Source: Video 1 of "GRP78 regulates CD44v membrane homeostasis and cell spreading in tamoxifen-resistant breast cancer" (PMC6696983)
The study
The authors examine GRP78, an ER chaperone also found on the surface of cancer cells, and CD44v (CD44v3-10), a transmembrane adhesion receptor variant, in tamoxifen-resistant MCF7 human breast cancer cells (MCF7-LR), using biochemistry, live single-molecule imaging, siRNA and antibodies.

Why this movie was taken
It is one of three example movies from dual-colour single-particle tracking (sptPALM with TIRF illumination) at the plasma membrane of a live MCF7-LR cell expressing both fusion proteins. Red is PATagRFP-GRP78 and green is CD44v-PAGFP, each a photoactivatable fluorescent fusion. Single molecules were localised in each camera frame by fitting, and positions were linked into trajectories; the movie appears to show these reconstructed tracks as coloured lines, not raw camera images. Both channels were recorded simultaneously and aligned with fiducial beads. Single panel, 30 ms per frame; the file has 10 frames. Scale bar 50 nm.

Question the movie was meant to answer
How do individual GRP78 and CD44v molecules move at the plasma membrane, and how do their paths relate to each other in space and time?

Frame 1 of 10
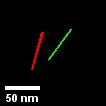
Two proteins are being followed one molecule at a time at the plasma membrane of a tamoxifen-resistant breast cancer cell. CD44v spans the membrane once. In other cells, CD44 binds hyaluronan outside, and its tail links through ERM proteins and ankyrin to the cortical cytoskeleton, which slows its diffusion (in endothelium, PMC7548125). GRP78 is an HSP70-family chaperone normally retained in the ER lumen; the fraction that escapes to the surface is thought to be held there largely by partner proteins (PMC12318151), so CD44v is a candidate anchor. If the two bind, their paths should stay together over successive frames; independent molecules should cross only by chance.

Here one GRP78 and one CD44v molecule are each represented by a single straight segment of about 55 nm. If each segment is one 30 ms step, both molecules are moving slowly, around 0.02–0.03 µm²/s, as expected for confined or tethered membrane proteins, although localisation error could account for much of such a short step. The straightness reflects two linked positions, not directed transport. The segments run roughly alongside, their matching ends about 41 and 27 nm apart. The molecules are therefore neighbours within one nanoscale patch, but proximity alone does not show binding, and TIRF could also include GRP78 in ER just beneath the membrane.

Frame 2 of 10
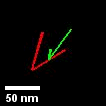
Both molecules turn back on themselves. GRP78 takes another step of about 54 nm, while CD44v moves only about 15 nm. The new segments show the order of travel: each molecule's first step ended where its second begins, and each then reversed by well over 90°. Such backtracking fits molecules held in a small membrane domain, or tethered to a partner or the cortical cytoskeleton, but localisation error also makes successive steps look reversed.

Matched in time, the two lie about 41, 27 and now 20 nm apart. The shrinking gap hides a change of sides: GRP78 passes to the other side of CD44v, a relative shift of about 45 nm. GRP78's line crosses CD44v's previous position, but it only joins two localisations, so it does not show contact there. Moving closer and reversing together fits a loose association or a shared compartment. The change of sides would argue against a rigid complex only if each position were known to well under 20 nm, and two steps cannot exclude chance.

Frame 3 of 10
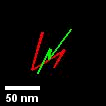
GRP78 and CD44v reverse again and this time move almost in parallel, GRP78 by about 28 nm and CD44v by about 40 nm, with headings within roughly 5° of each other. They end about 27 nm apart, against 20 nm before, and their relative position changes by only about 12 nm. This coordinated step is what a complex or two molecules carried by one moving membrane patch would produce. Stage vibration, which shifts both channels alike, or chance could do the same over 30 ms.

CD44v now lies about 10 nm from where GRP78 was two frames (60 ms) ago. The two therefore revisit the same small area at different times, as expected if they share a compartment. A bound pair whose positions are each known only to within a couple of tens of nanometres would appear to do the same, so the revisit does not choose between shared confinement and contact.

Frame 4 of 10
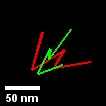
GRP78 and CD44v turn together for a second consecutive step, strengthening the case for coupled motion, although GRP78 pulls ahead. Both swing round by about 130–140° and set off with headings about 10° apart, but GRP78 covers roughly 51 nm and CD44v 37 nm, widening their gap from about 27 to 41 nm. A flexible complex, or a membrane patch carrying both proteins, could produce such matched turns with unequal steps. Shared stage vibration would also align the headings; the 16 nm mismatch could then be localisation error alone.

CD44v's new line passes almost through GRP78's previous position and ends about 10 nm from it, so CD44v reaches this spot roughly one frame after GRP78 left it. The overlapping lines therefore show a shared route, not simultaneous contact. GRP78 now lies some 40 nm outside the area either track covered before, so any shared confinement zone must be larger than it seemed, or mobile, unless this one GRP78 position is misplaced.

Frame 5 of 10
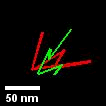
GRP78 and CD44v both reverse for a third time, but they no longer move as a matched pair. GRP78 doubles back almost along its own path for about 84 nm, its longest step yet, and returns to within a few nanometres of where its first step ended. CD44v turns by about 150° but covers only about 18 nm, on a heading some 45° away from GRP78's.

The gap shrinks from 41 to about 32 nm, yet GRP78 again ends on the opposite side of CD44v, a relative shift of about 70 nm. Shared stage vibration cannot produce that difference, but independent localisation errors can, so it weakens the case for tight coupling without excluding a bound pair. GRP78's excursion beyond the shared area was brief: it is back on ground it covered earlier, while CD44v lies about 11 nm from where GRP78 was two frames ago. Loose shared confinement would fit, and one misplaced GRP78 localisation in the last frame would create the same out-and-back step.

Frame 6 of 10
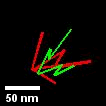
GRP78 and CD44v both reverse again but diverge: GRP78 steps about 36 nm and CD44v about 31 nm, on headings roughly 55° apart, so their gap widens to about 37 nm. Turning back together fits two molecules recoiling within one small area, though localisation error favours apparent reversals too. Shared stage vibration would not split their directions like this, and neither would a rigid complex unless each position carried its own error of a couple of tens of nanometres.

The molecules also keep entering each other's recent territory. GRP78 ends about 11 nm from CD44v's last position, while CD44v now lies within a few nanometres of GRP78's outward path. That fits a larger shared compartment, probably a membrane domain or loose cortical corral. It does not reach the far end of GRP78's earlier excursion, so a single misplaced GRP78 localisation remains possible there, and sustained binding blurred by error is not ruled out.

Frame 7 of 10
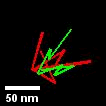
GRP78 and CD44v both double back once more, turning by about 145° and 160°, which keeps them in the same nanoscale patch. GRP78 steps about 49 nm. CD44v covers a similar distance, its longest step since the first, although its exact end is blurred where it meets older track. After seven intervals (about 210 ms), GRP78 lies only about 26 nm from where it started and CD44v about 70 nm. Free diffusion at the rate suggested by the first step would typically carry them about 145 nm, so confinement or tethering fits better. Nearly immobile molecules with tens of nanometres of localisation error would look much the same.

Their headings differ by about 75°, and although the gap shrinks from 37 to roughly 28 nm, GRP78 swaps sides of CD44v again. The new lines cross, but that does not show simultaneous contact. CD44v now sits about 11 nm from GRP78's position two frames ago, another revisit that a shared compartment would explain. Even so, all the steps so far agree in direction more than independent jitter usually would: over seven steps the two sets of displacements correlate at about 0.6. Part of the motion may therefore be shared, through a complex, a common patch or stage vibration.

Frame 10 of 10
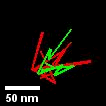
GRP78 and CD44v stay in the same patch to the end of the record, with GRP78 ranging more widely. Three more steps have accumulated, and some are partly hidden because the lines overlap. GRP78 mostly retraces its last path, shifts sideways by nearly 20 nm, then makes a jump of about 67 nm, ending about 44 nm from its start. CD44v goes back over its own track for two steps, then adds a short spur in the last one.

Over ten intervals (about 300 ms), the step-based estimate used earlier predicts roughly 170 nm of free diffusion. All of both paths fit within about 85 nm, and displacement hardly grows with time: GRP78 is typically 40–50 nm away after one interval or five, CD44v about 30–40 nm. Each step also tends to cancel the one before. This is what molecules tethered or corralled within less than 30 ms would show, and equally what immobile molecules would show with localisation errors of about 25 nm (GRP78) and 16–19 nm (CD44v) per axis.

The molecules finish nearly 50 nm apart, wider than at any earlier visible position. Errors of that size would produce such a gap by themselves, so it does not exclude a bound pair. Shared confinement, loose association and a stable complex all remain possible, and a single pair cannot establish binding.

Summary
CD44v, a membrane-spanning adhesion receptor, and GRP78, a chaperone that reaches the surface mainly as a peripheral protein held by partners (PMC12318151), are each followed as one molecule at about 30 ms per step. Both stay within a patch about 85 nm across for about 300 ms, where free diffusion at the step-based estimate would carry them roughly 170 nm. They begin as neighbours and double back at almost every step, and displacement hardly grows with time, as expected of tethered or corralled proteins. Between about 60 and 120 ms (frames 3–4), they take two near-parallel steps and turn together. By about 150 ms (frame 5) the match loosens: GRP78 makes a step of about 84 nm while CD44v moves about 18 nm. They then diverge and turn back within the same ground. Their gap ranges from about 20 to 40 nm through frame 7 and is nearly 50 nm at the end. Immobile molecules with localisation errors of about 25 nm (GRP78) and 16–19 nm (CD44v) per axis would give the same step sizes and reversals, so no real diffusion can be measured here.

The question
Partly. GRP78 and CD44v both move in short, reversing steps and occupy the same nanoscale area over the same period (frames 1–10). Their steps match best in frames 3–4, but the agreement is not confined to them: over frames 1–7 the two sets of steps correlate at about 0.6, which independent jitter of this size would reach only about 2% of the time. That mildly favours shared motion, by a complex, a common membrane patch or stage vibration. The changes of side and the widening gap do not argue against a stable complex, because localisation error alone would produce them. Crossing lines join positions from different times and do not show contact. This pair stays in place and so cannot show travel together. In the two companion movies, pairs move some 200–300 nm along the same route while their gap still fluctuates by tens of nanometres, which is stronger evidence for association than this record. Other work reports GRP78 binding CD44v in vitro (PMC12834970). These are selected examples, so one pair cannot establish binding or how common it is.

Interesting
1. CD44v lands about 10–11 nm from places GRP78 occupied 30–60 ms earlier in four frames (3–5, 7); shuffling the order of positions gives about one. CD44v might follow GRP78 through a shared compartment. Confidence is low, because the distance limit was chosen after seeing the data and GRP78 follows CD44v little more than chance. Time-shifted pair analysis of many tracks would test it.

2. GRP78 takes longer steps than CD44v, averaging about 51 against 35 nm through frame 7, and also ranges more widely in both companion movies. It could be loosely held while CD44v is anchored to the cortex, as CD44 often is in endothelium (PMC7548125). Confidence is low, because the same two fluorophores are used throughout and may differ in precision. Swapping them, measuring fixed cells, and disrupting actin or the CD44v tail would separate these.

3. The two molecules' steps agree in direction more than expected, most clearly in frames 3–4, which might reflect binding or a moving membrane patch. Confidence is low, since stage vibration could align them and there are few steps. Simultaneous bead tracking, single-molecule FRET at the cell surface, and binding-deficient mutants would test it. Surface-only antibody labelling would exclude GRP78 in nearby ER.

